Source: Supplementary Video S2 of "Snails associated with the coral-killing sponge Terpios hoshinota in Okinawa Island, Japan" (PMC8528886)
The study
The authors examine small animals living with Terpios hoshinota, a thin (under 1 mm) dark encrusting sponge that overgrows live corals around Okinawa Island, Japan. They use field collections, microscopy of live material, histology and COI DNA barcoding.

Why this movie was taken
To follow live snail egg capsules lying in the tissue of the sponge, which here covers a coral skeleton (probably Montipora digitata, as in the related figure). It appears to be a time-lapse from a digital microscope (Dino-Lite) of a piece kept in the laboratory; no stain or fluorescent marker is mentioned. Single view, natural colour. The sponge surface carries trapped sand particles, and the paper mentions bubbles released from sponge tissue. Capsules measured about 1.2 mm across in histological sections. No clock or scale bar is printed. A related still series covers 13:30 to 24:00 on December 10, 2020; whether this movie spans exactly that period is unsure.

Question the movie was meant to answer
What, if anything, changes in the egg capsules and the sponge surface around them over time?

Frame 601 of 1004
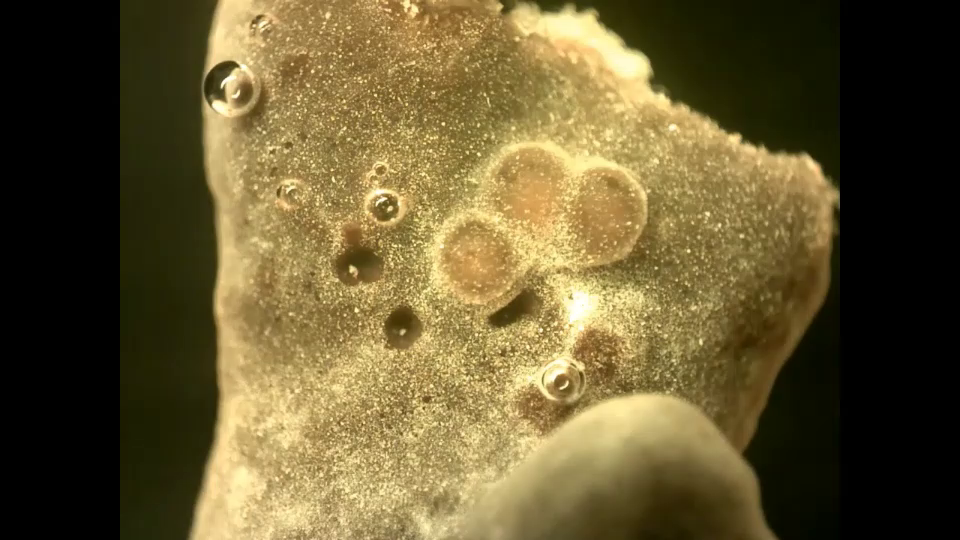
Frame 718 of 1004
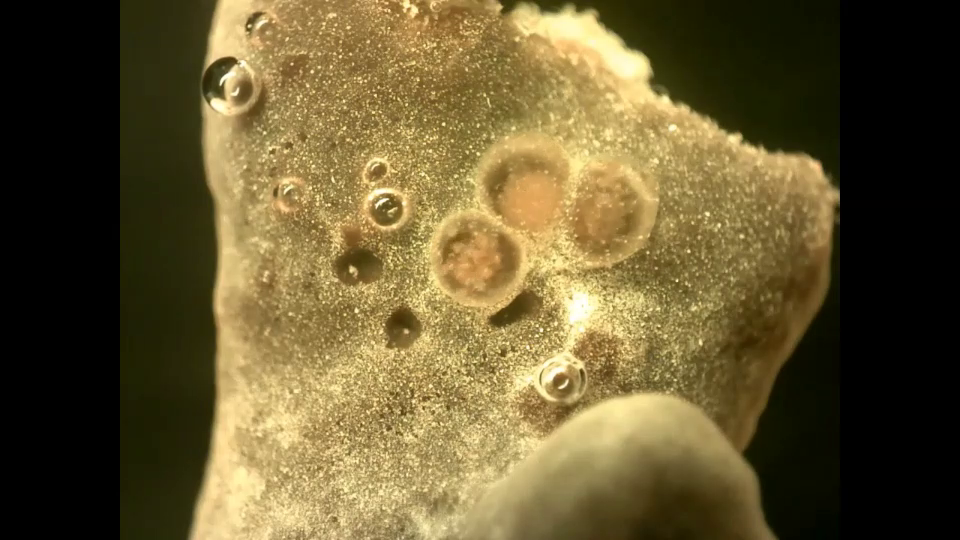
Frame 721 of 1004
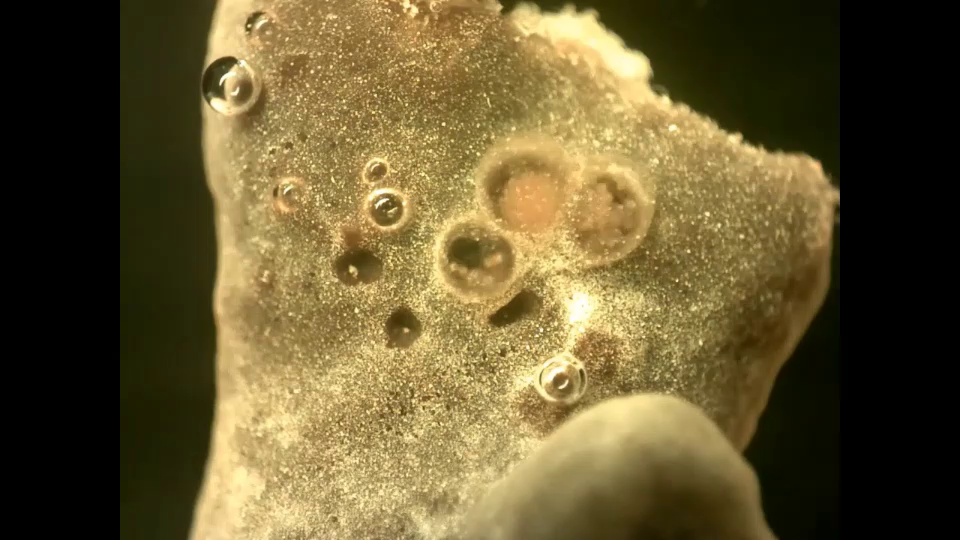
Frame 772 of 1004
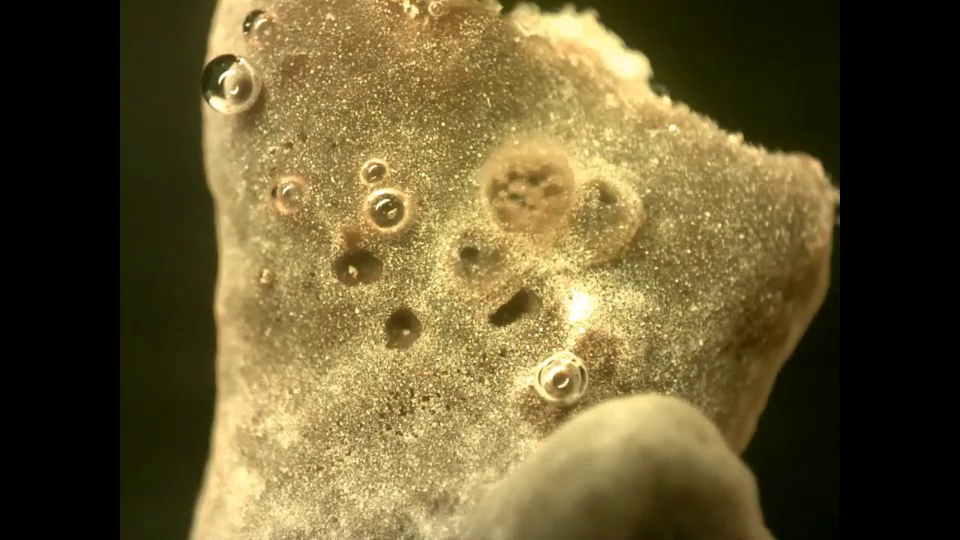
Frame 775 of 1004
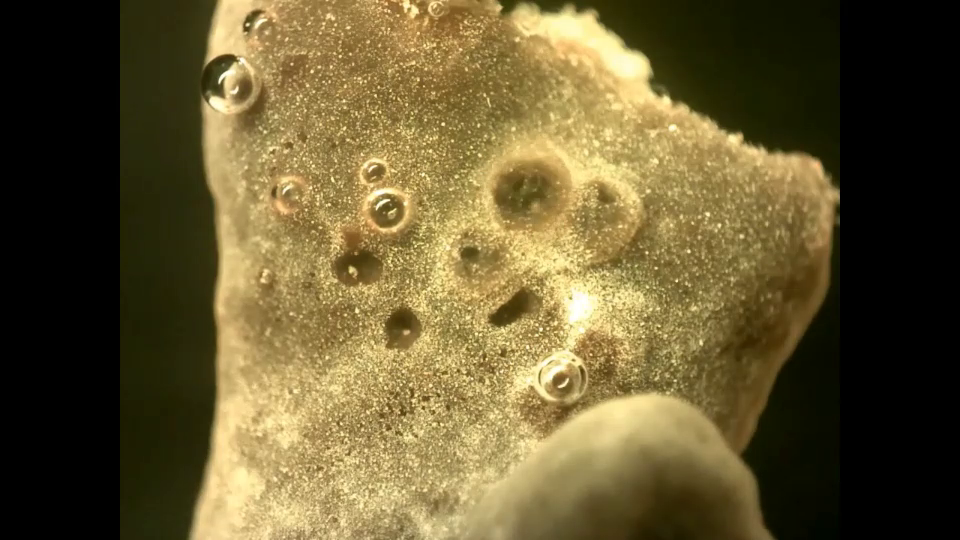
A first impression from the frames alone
Emptying may have two steps: the compact embryo mass comes apart inside an intact-looking capsule, then the capsule empties. Seen: a clear zone opens around each compact mass as the wall moves outward. The mass then becomes lumpy (capsule beside the slit and outermost capsule by 716) and dark gaps form before contents vanish. The middle capsule shows it best: a compact mass at 745, separated clumps spread across the whole capsule at 772, a mostly dark cavity at 775. Inference: something holding the embryos together (inner envelope, jelly or albumen) dissolves first, or larvae become motile, and the outer wall opens later. The spread is into space that already existed, so swelling alone does not explain it.

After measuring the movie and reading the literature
Snail larvae loosen just before capsules collapse
In three snail egg capsules inside a sponge, a tight ball of larvae came loose about one time-lapse picture before the capsule wall sprang back and the capsule emptied, clearly in two and only weakly in the third.

What cannot be settled comes first. The movie holds three capsules on one sponge piece, pictures are about 100 s apart by figure matching, and no test of cause was possible: no video-rate view of cilia, no staged sections, and the other two movies show no capsules.

What is seen is an order. In all three capsules a warm-coloured ball of larvae in a clear zone loosens, then the wall recoils and the contents disappear. In the slit capsule, gaps and separate bodies appear at 719 while the wall and rim are unchanged; the recoil is at 721. In the middle capsule the clear zone fills at 763 (brightness 93 to 126) with an unchanged rim; recoil is clear at 769 and the cavity is mostly dark at 775. The third capsule is weak support: it is slightly lumpy at 715, but when its larvae reach the edge at 719 the top of the rim has changed too, so it may already be opening. The rim of the middle capsule also begins to change at 767. Loosening before any visible rim change is therefore clear in two of three, by one picture each, and an unseen small opening remains possible.

The first reader offered two causes. A switch to motility at the moment of spreading is contradicted in two of three capsules: texture inside the ball was reshuffled continuously from frame 635 (slit) and 679 (middle), about 84 frames before loosening, while control sponge stayed still. In the right capsule motion appears only at 715, so the idea survives there, although poor visibility could explain it. Loss of something holding the larvae together is possible but undemonstrated. The middle ball kept its shape despite vigorous stirring, which favours retention; against it, some bodies left at 755 and the zone was clear again at 757, no membrane is visible, and the paper's sections show larvae scattered to the wall. Crowding that ends when activity is strong enough explains much of this too. Swelling is not the immediate trigger in the middle capsule, whose wall hardly moved from 733 to 763.

The source paper already states that capsules swell, larvae swim actively inside and then hatch; Figure 6 shows the compact and emptied stages but not the loosened one, and Figure 5 shows only adults and free larvae. Cowries likewise swim more before escaping, and sea hare inner capsules fail before the outer wall. What remains new is the picture-level timing in these three capsules. This is a real but modest detail of a known hatching pattern.

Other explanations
1. Activity alone (about 0.4): packed larvae disperse when swimming is strong enough. For: gradual rise of motion in 2 of 3, the 755-757 excursion, the source's 'swam actively inside the capsule', increased swimming before hatching in cowries (PMC10090884). Against: strong stirring for about 30 frames in the middle capsule without lasting spread, then abrupt spread.
2. A small opening comes first and fluid exchange frees the larvae before visible recoil (about 0.25): for: one-picture leads, the right capsule's rim changing at 719 and faint rim change in the middle at 767. Against: rim and wall unchanged at slit 719 and middle 763. Not excluded.
3. Light response or shared disturbance: slit and right recoil in the same picture (for); middle recoils 48 frames later (against). Untestable; can coexist.
4. Artefact of compression, focus or thinning sand veil (under 0.05 for the spread): control sponge quiet and contents permanently gone. The sand veil can hide earlier motion, so the motion onset is a latest bound; the right capsule's lack of early motion may be poor visibility.

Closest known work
Nearest: PMC8528886 (source, opened): same capsules, same broad sequence in words; no timing or mechanism.
PMC10090884 (opened): cowries; increased swimming inside the capsule is the first pre-hatching sign, larvae bump the wall and leave by an escape aperture. Same: activity precedes opening. Differs: no ball that loosens, no wall recoil, not in sponge.
PMC5291104 (opened): sea hare; individual capsules deteriorate and break, then larvae break through the ribbon wall. Same: inner covering fails before the outer wall. Differs: many capsules in a jelly ribbon.
PMC6650077 (opened): passages read say nothing on this sequence.
Left as new: only the picture-level timing of loosening against recoil and the stirring before it. Searches gave no other cerithiopsid hatching description; older non-open literature could not be searched.

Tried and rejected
Warm-colour area of the mass: confounded by the thinning sand veil and by threshold (a check gave a middle diameter of 56-64 px and a shrinking slit diameter), not used. Raw frame differences: spoiled by held pictures and keyframes. Container frame rate: not available. A two-picture lead in the middle capsule: withdrawn to one safe picture after checks. Clear precedence in the right capsule: withdrawn to weak after a check. 'Motility switches on when the mass spreads': rejected in 2 of 3 capsules, unresolved in the right, where it would fit. 'Swelling alone': rejected for the middle capsule only; the slit wall was also flat from 701 to 719, the right wall still creeping outward. Middle wall moving in at 721-731: relaxation toward collapsed neighbours or a small leak, unresolved.

